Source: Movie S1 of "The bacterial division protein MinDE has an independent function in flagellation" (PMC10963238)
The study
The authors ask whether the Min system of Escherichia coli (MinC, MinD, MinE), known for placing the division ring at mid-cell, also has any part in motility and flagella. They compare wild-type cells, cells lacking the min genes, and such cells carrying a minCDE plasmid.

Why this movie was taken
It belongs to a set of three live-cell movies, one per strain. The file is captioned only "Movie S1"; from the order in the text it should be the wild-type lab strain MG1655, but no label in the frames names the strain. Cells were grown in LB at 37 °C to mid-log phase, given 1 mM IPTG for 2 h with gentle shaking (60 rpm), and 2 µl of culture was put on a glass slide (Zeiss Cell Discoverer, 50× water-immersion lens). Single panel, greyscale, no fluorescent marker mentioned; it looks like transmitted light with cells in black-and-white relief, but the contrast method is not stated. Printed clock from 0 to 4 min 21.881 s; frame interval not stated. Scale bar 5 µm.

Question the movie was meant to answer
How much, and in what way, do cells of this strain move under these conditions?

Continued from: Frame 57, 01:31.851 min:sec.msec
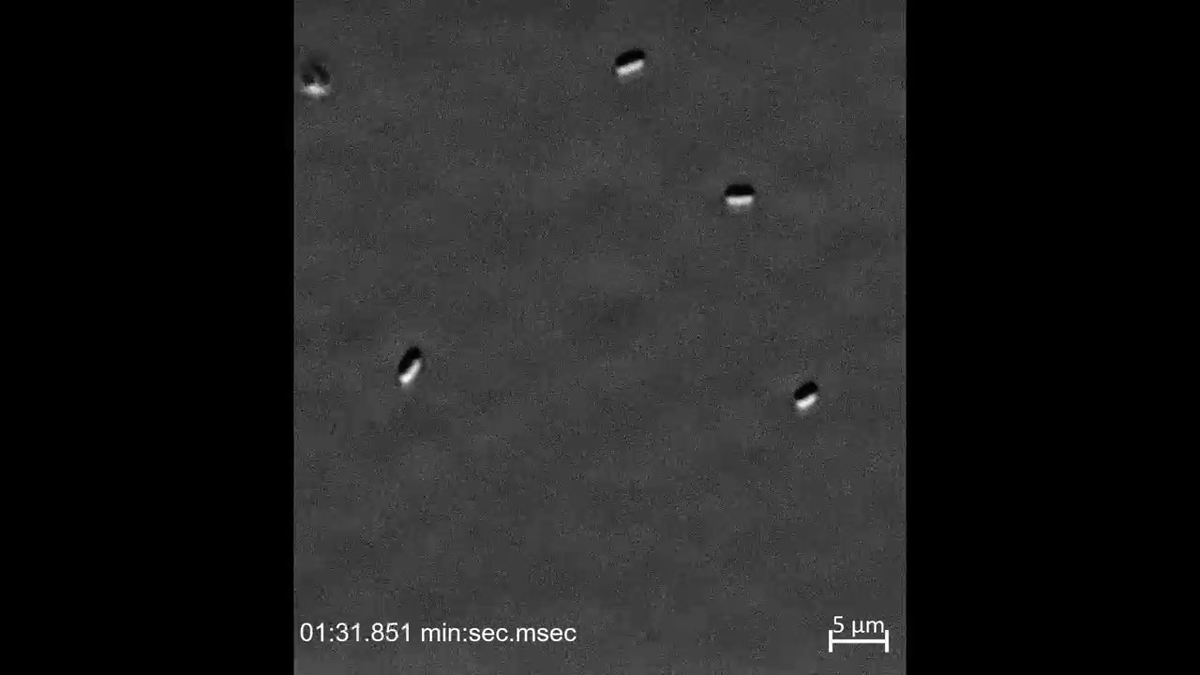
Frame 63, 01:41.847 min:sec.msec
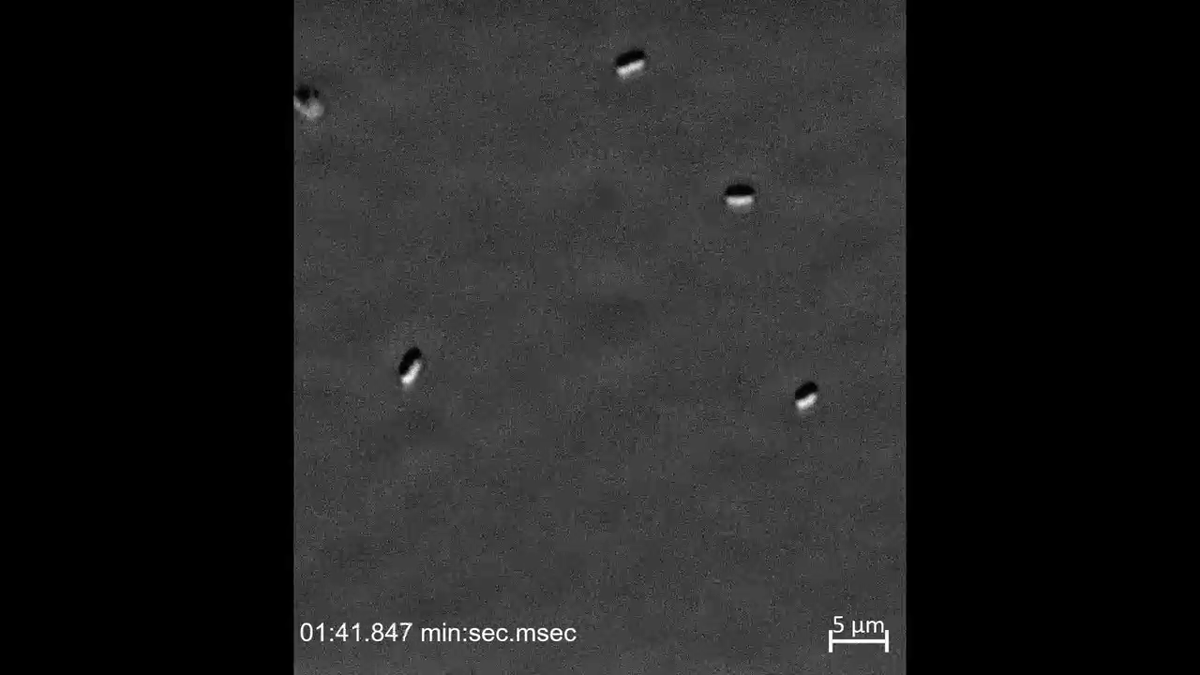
The loose cell is still wandering and turning passively, now with clearer evidence that it is a rod-shaped bacterium. At about 94 s it settles into the focal plane, lying nearly flat and as sharp as the adhered cells, with a similar length of roughly 2–2.5 µm. By 98 s it has become narrow and steep, so it has either swung by something like a right angle or tipped partly upright, and by 102 s it is blurred again at the border.

It first moves inward by about 1 µm, then turns back, ending about 2.3 µm from its start after 10 s. Its individual 2 s steps of about 0.5–1.4 µm imply a diffusion coefficient near 0.1 µm²/s, at the low end of my earlier estimate, as expected for a cell slowed by nearby glass. The return leg is fairly steady, but at about 0.5 µm/s it is far slower than a run; chance or weak drift would suffice.

The four adhered cells remain fixed.

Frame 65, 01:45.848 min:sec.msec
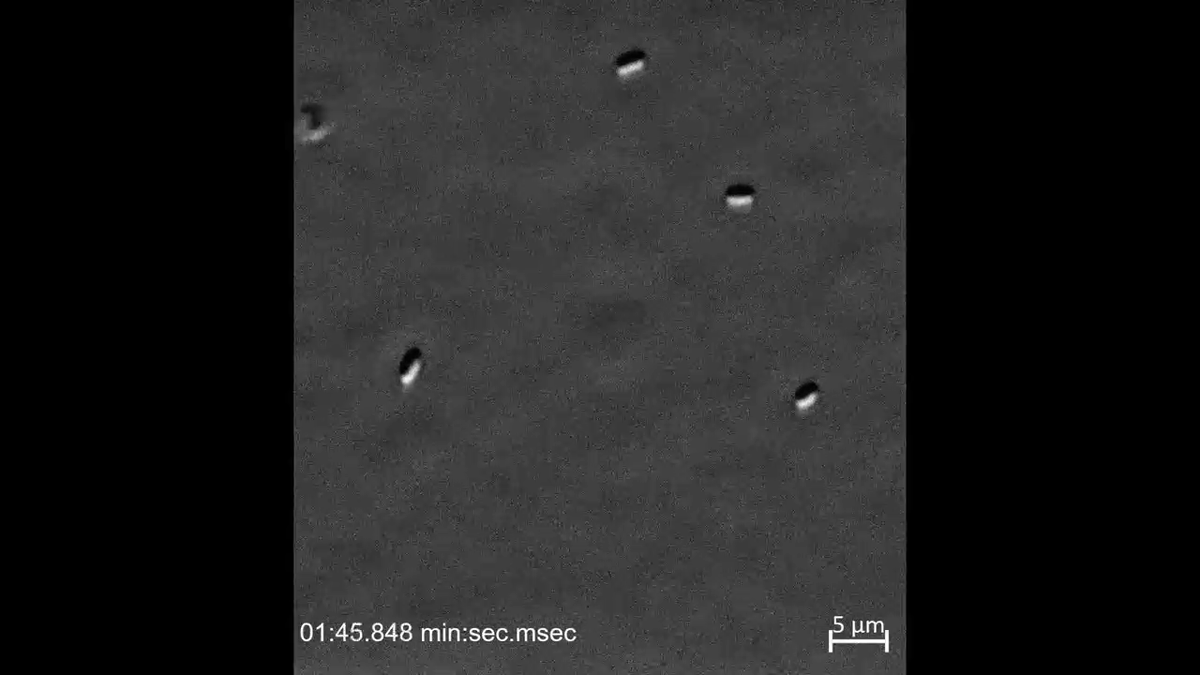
The loose cell is still being carried and turned by what looks like thermal motion, with no run. It moves about 1.7 µm inward and along the border in the first 2 s, then about 0.8 µm along the border and slightly back toward it. The turn away from the border weakens the steady drift I allowed for on its return leg. These two steps are too few for a firm estimate, but they imply roughly 0.2 µm²/s, within the earlier diffusive range, and a net shift of about 2 µm in 4 s is far short of a run.

The cell also keeps moving in depth. It sharpens into a compact body near 104 s, perhaps a rod tipped partly on end, and by 106 s it has become a faint, hooked blur. Such rapid loss of focus shows that it is not lying flat against the glass like the adhered cells. Weak or uncoordinated motor activity could be hidden within this wandering.

The four adhered cells remain fixed.

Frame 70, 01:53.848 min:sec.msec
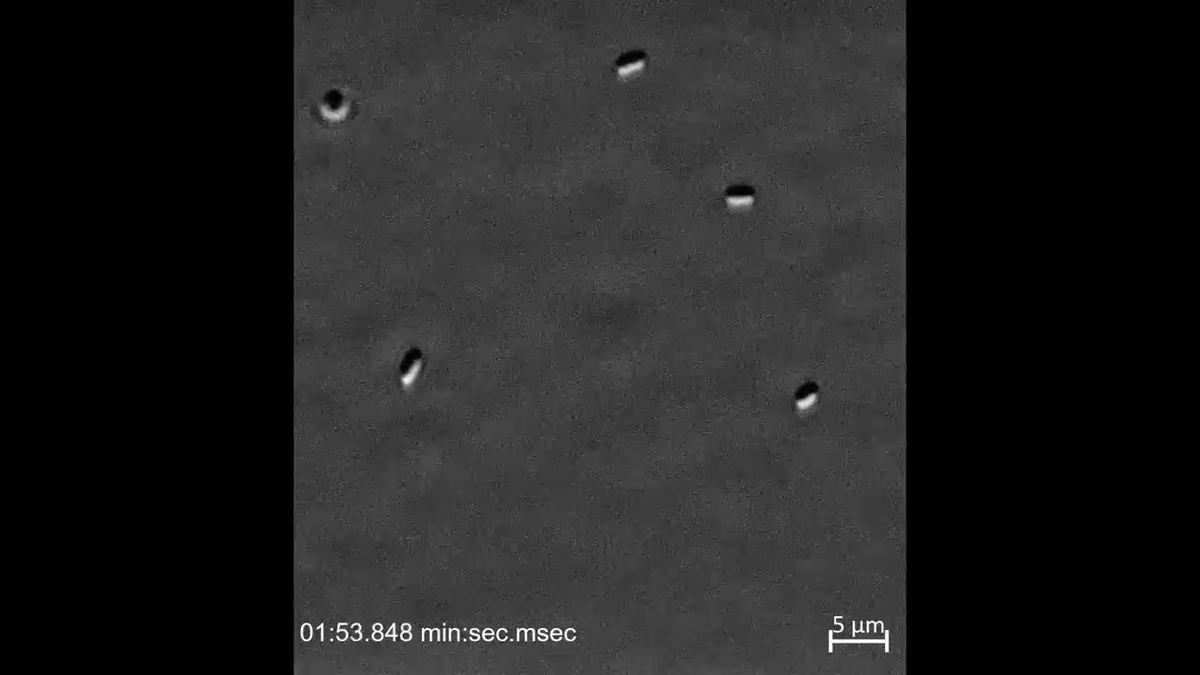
The loose cell is still suspended, moving and tipping at a pace that thermal motion can explain. Its 2 s steps vary from about 0.5 to 1.7 µm, with changes in direction, and take it only about 2.3 µm from its starting point in 8 s. They imply roughly 0.2 µm²/s, the same range as before, whereas a steady run would have covered more than 100 µm.

The cell stays out of focus until 112 s, passing through ring-like and elongated blurs, then becomes a dark, compact body at 114 s. It has probably returned toward the focal plane and tipped so that one pole points along the viewing axis. Thermal rotation can turn a rod this size by tens of degrees in 2 s, so no motor is needed. The two-lobed blur just beforehand is not evidence of division, because defocus could produce it in a tilted single rod.

The four adhered cells remain fixed, and no second loose cell has returned.

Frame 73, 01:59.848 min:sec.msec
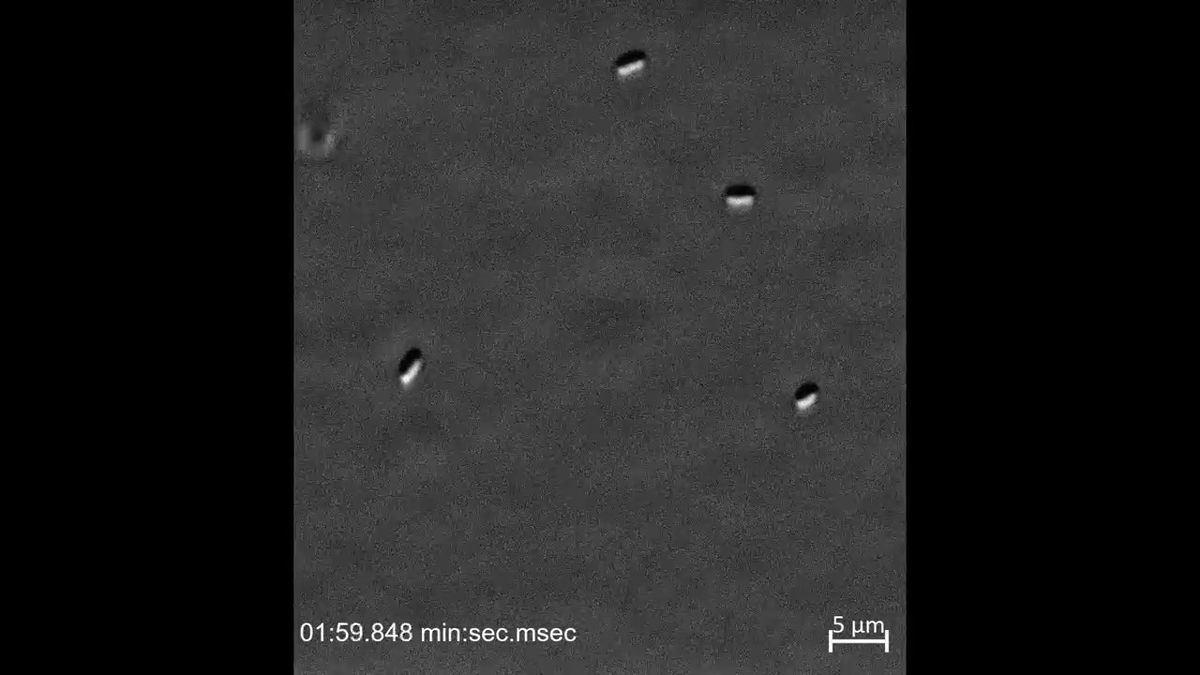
The loose cell leaves the focal plane again, still carried by what is probably thermal motion rather than flagellar thrust. It takes two relatively large steps of about 1.8 µm, first toward the border and then along it, before almost stopping with a shift of roughly 0.3 µm. That uneven sequence averages about 0.25 µm²/s, toward the upper end of my earlier range. Its net shift of about 3 µm in 6 s compares with more than 100 µm for a steady run.

The cell is still compact at 116 s, then becomes a long, hollow blur by 118 s and a faint cup by 120 s, so it has changed depth within about 2 s and may also have tipped. Defocus makes the later positions less certain. A brief, weak push cannot be excluded, but no sustained swimming follows the larger steps.

The four adhered cells remain fixed after two minutes, so all the visible movement still comes from one suspended cell.

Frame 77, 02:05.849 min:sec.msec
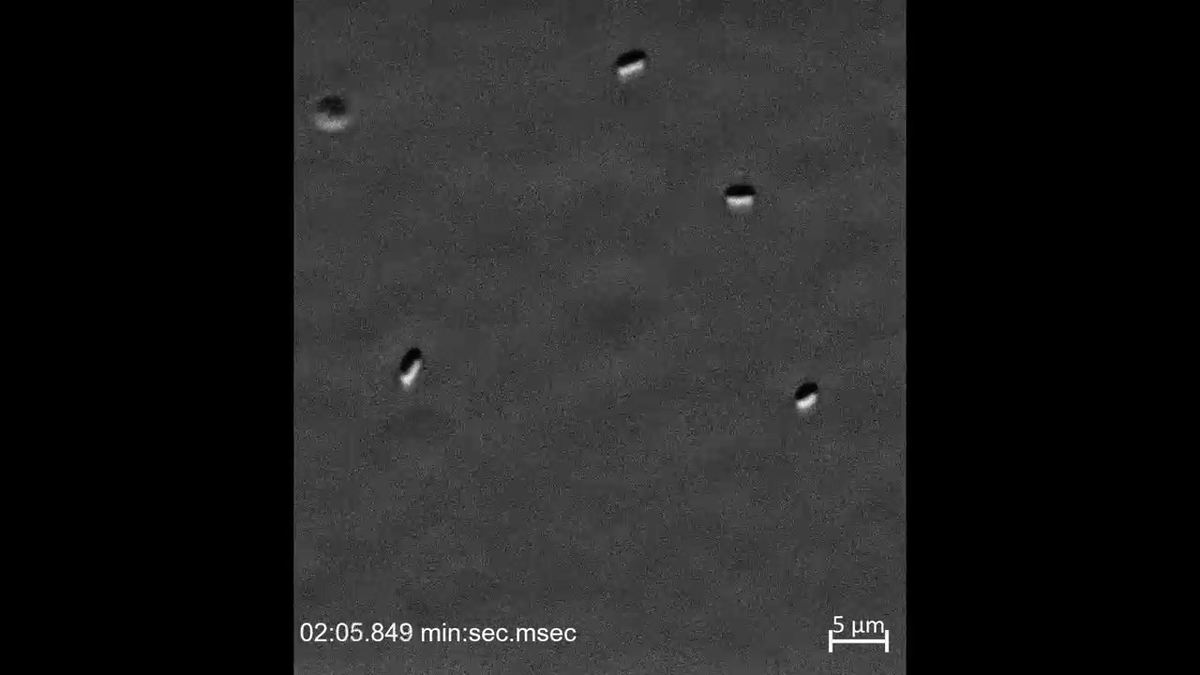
The loose cell returns from out of focus, and its wandering still matches thermal motion. Its three 2 s steps are about 1.3, 0.2 and 1.5 µm: first inward from the border, then a near halt, then along the border. Together they imply roughly 0.16 µm²/s, back in the middle of my earlier range, and the net shift is about 2.4 µm in 6 s. The larger steps of the last interval were therefore not the start of sustained propulsion.

The cell stays away from the focal plane as a ring until 124 s, then becomes a broad, softly edged body by 126 s. Its breadth, near the 2.5 µm length of an adhered cell, suggests that it has come close to focus lying roughly sideways, although residual blur leaves its tilt uncertain.

The four adhered cells keep their positions. Repeated sampling of one loose cell strengthens the case that this cell is not running, but says little about the whole strain.

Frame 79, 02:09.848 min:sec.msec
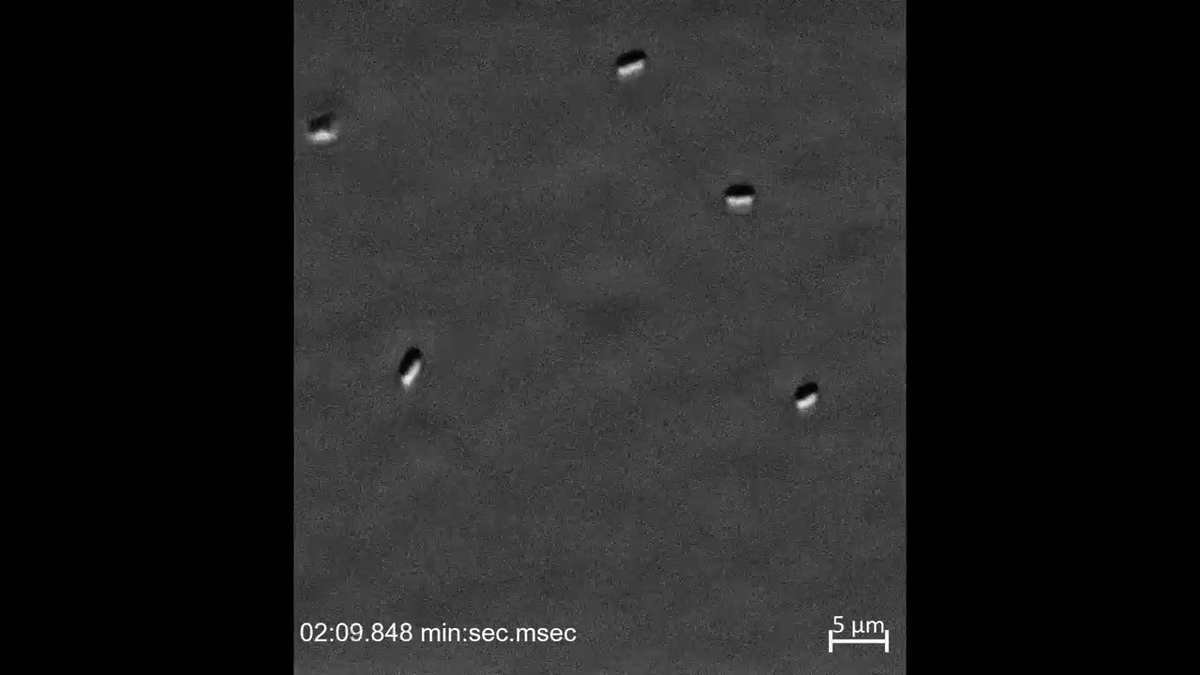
The loose cell stays suspended and moves as thermal jostling would move it. It steps about 1.3 µm toward the border, then about 1.4 µm along it, roughly at a right angle to the first. The two steps imply about 0.2 µm²/s, within my earlier range, and the net shift is about 1.7 µm in 4 s, where a steady run would have covered about 80 µm. The cell also becomes more compact and better defined without matching the sharpness of the adhered cells, so it is probably nearer the focal plane and has turned or tipped somewhat.

Why this cell does not run cannot be seen here: it may have few flagella, idle motors or uncoordinated filaments. In other work, flagellar expression varies between cells and between stocks of MG1655, partly through insertions upstream of the master regulator flhDC, so even a wild-type cell need not swim.

The four adhered cells remain fixed.

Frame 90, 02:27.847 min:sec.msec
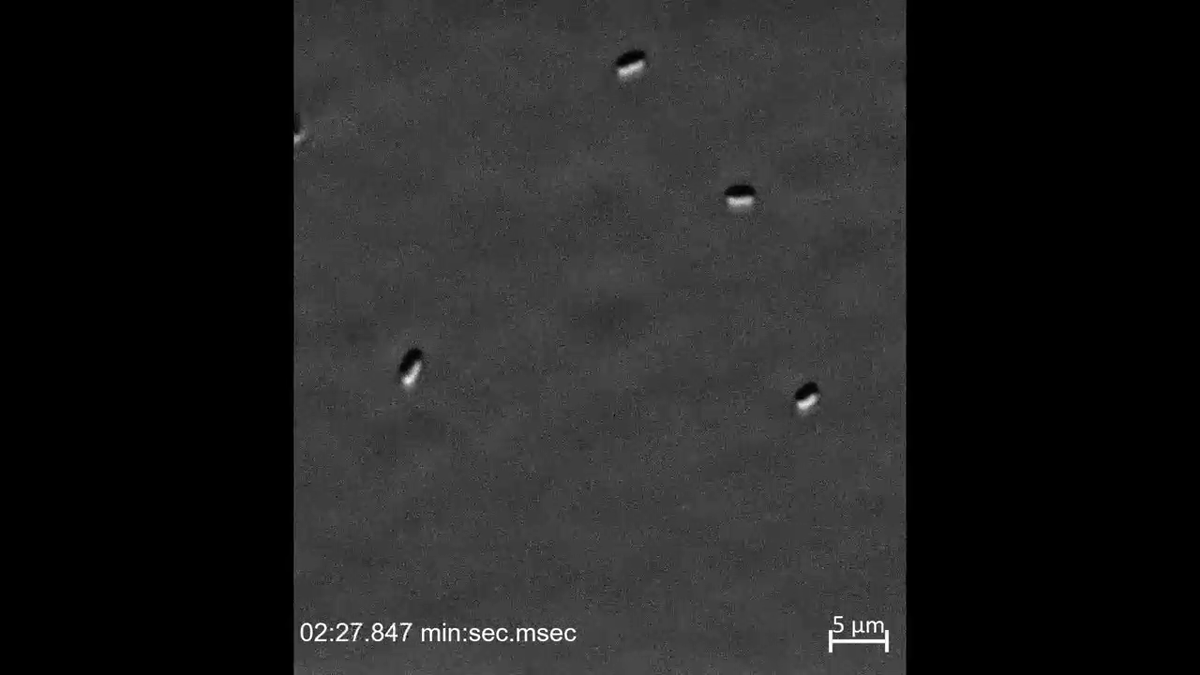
The loose cell lingers, then wanders back across the border, again without a run. For about 10 s its centre stays within roughly 0.8 µm of one place, although the cell itself is not still: it goes from lying broadside to narrow and steep by 132 s, back to a shallower tilt by 136 s, and to a narrow body by 140 s. It then moves about 1.3 µm toward the border by 144 s, and only a sliver remains at 148 s.

The cell still takes steps of about 0.3-1.4 µm per 2 s, but they nearly cancel, leaving a net shift of about 0.4 µm in 10 s. That suggests a cell close to the glass, where drag slows its movement, or one briefly held by a pole or flagellum. It is also better focused at 134-136 s, which fits a position near the adhered cells' plane. Its steps imply about 0.1 µm²/s, the low end of my earlier range, so chance could explain the small net shift, and the turns show no consistent direction that would reveal a motor.

The four adhered cells remain fixed.

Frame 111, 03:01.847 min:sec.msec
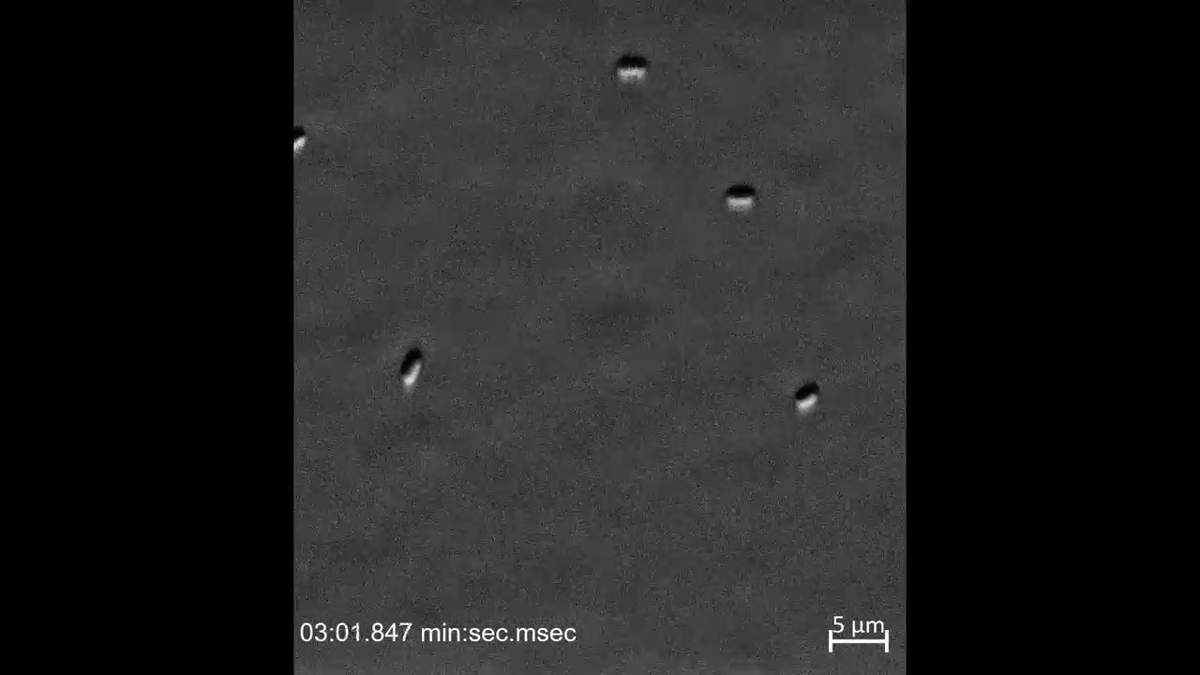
One of the four adhered cells has partly loosened its grip on the glass. It keeps its angle until 180 s, but by 182 s it has swung roughly 20°, so the change took no more than 2 s. One pole stays nearly in place while the other moves about 0.7 µm, so it has probably lost some contacts and pivoted about those that remain. The other three adhered cells stay essentially in place, which argues against stage movement. Thermal jostling after a bond broke could cause this turn, as could torque from a flagellar motor; one new angle cannot tell them apart. My reading of firm, lasting adhesion therefore no longer holds for this cell.

The loose cell nearly vanishes by 152 s. Probably the same cell then shows at the border, shifting about 1.5 µm along it by 166 s and most of the way back by 180 s. It stays fairly well focused, which fits slow wandering near the glass, but its cut-off body prevents a reliable speed estimate. No run is visible.

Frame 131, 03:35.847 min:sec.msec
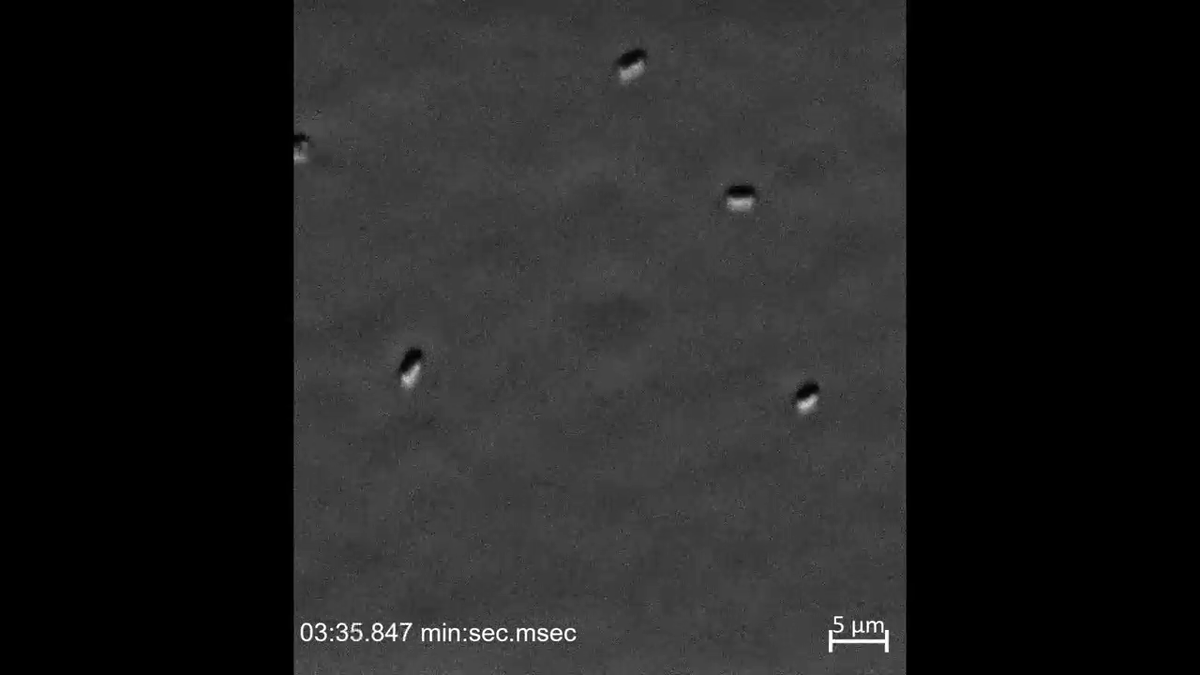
The partly loosened cell rocks about an attachment near one pole, then swings back to almost the pose it held before it came loose. From 182 to 200 s its angle wavers between level and about 12° beyond, sometimes within 2 s, while one pole stays within about 0.15 µm. By 202 s the other pole has swung back about 0.9 µm, leaving the cell within a few degrees of its original tilt, where it stays to 210 s. It then steepens by roughly 10° near 212 s, and the nearly fixed pole shifts slightly too, so the hold at that end may also be giving. Irregular rocking and return to an old pose fit thermal swinging on a few bonds that break and re-form better than a freely spinning tethered cell. A motor stalled by contacts and then reversing could also do this.

The border cell stays in reasonable focus and shifts by only about 1 µm along the border in 34 s, where free diffusion at my earlier estimate would give about 3 µm. It has probably begun to stick to the glass too, though its hidden part prevents certainty.

The other three adhered cells remain fixed, and no cell runs.

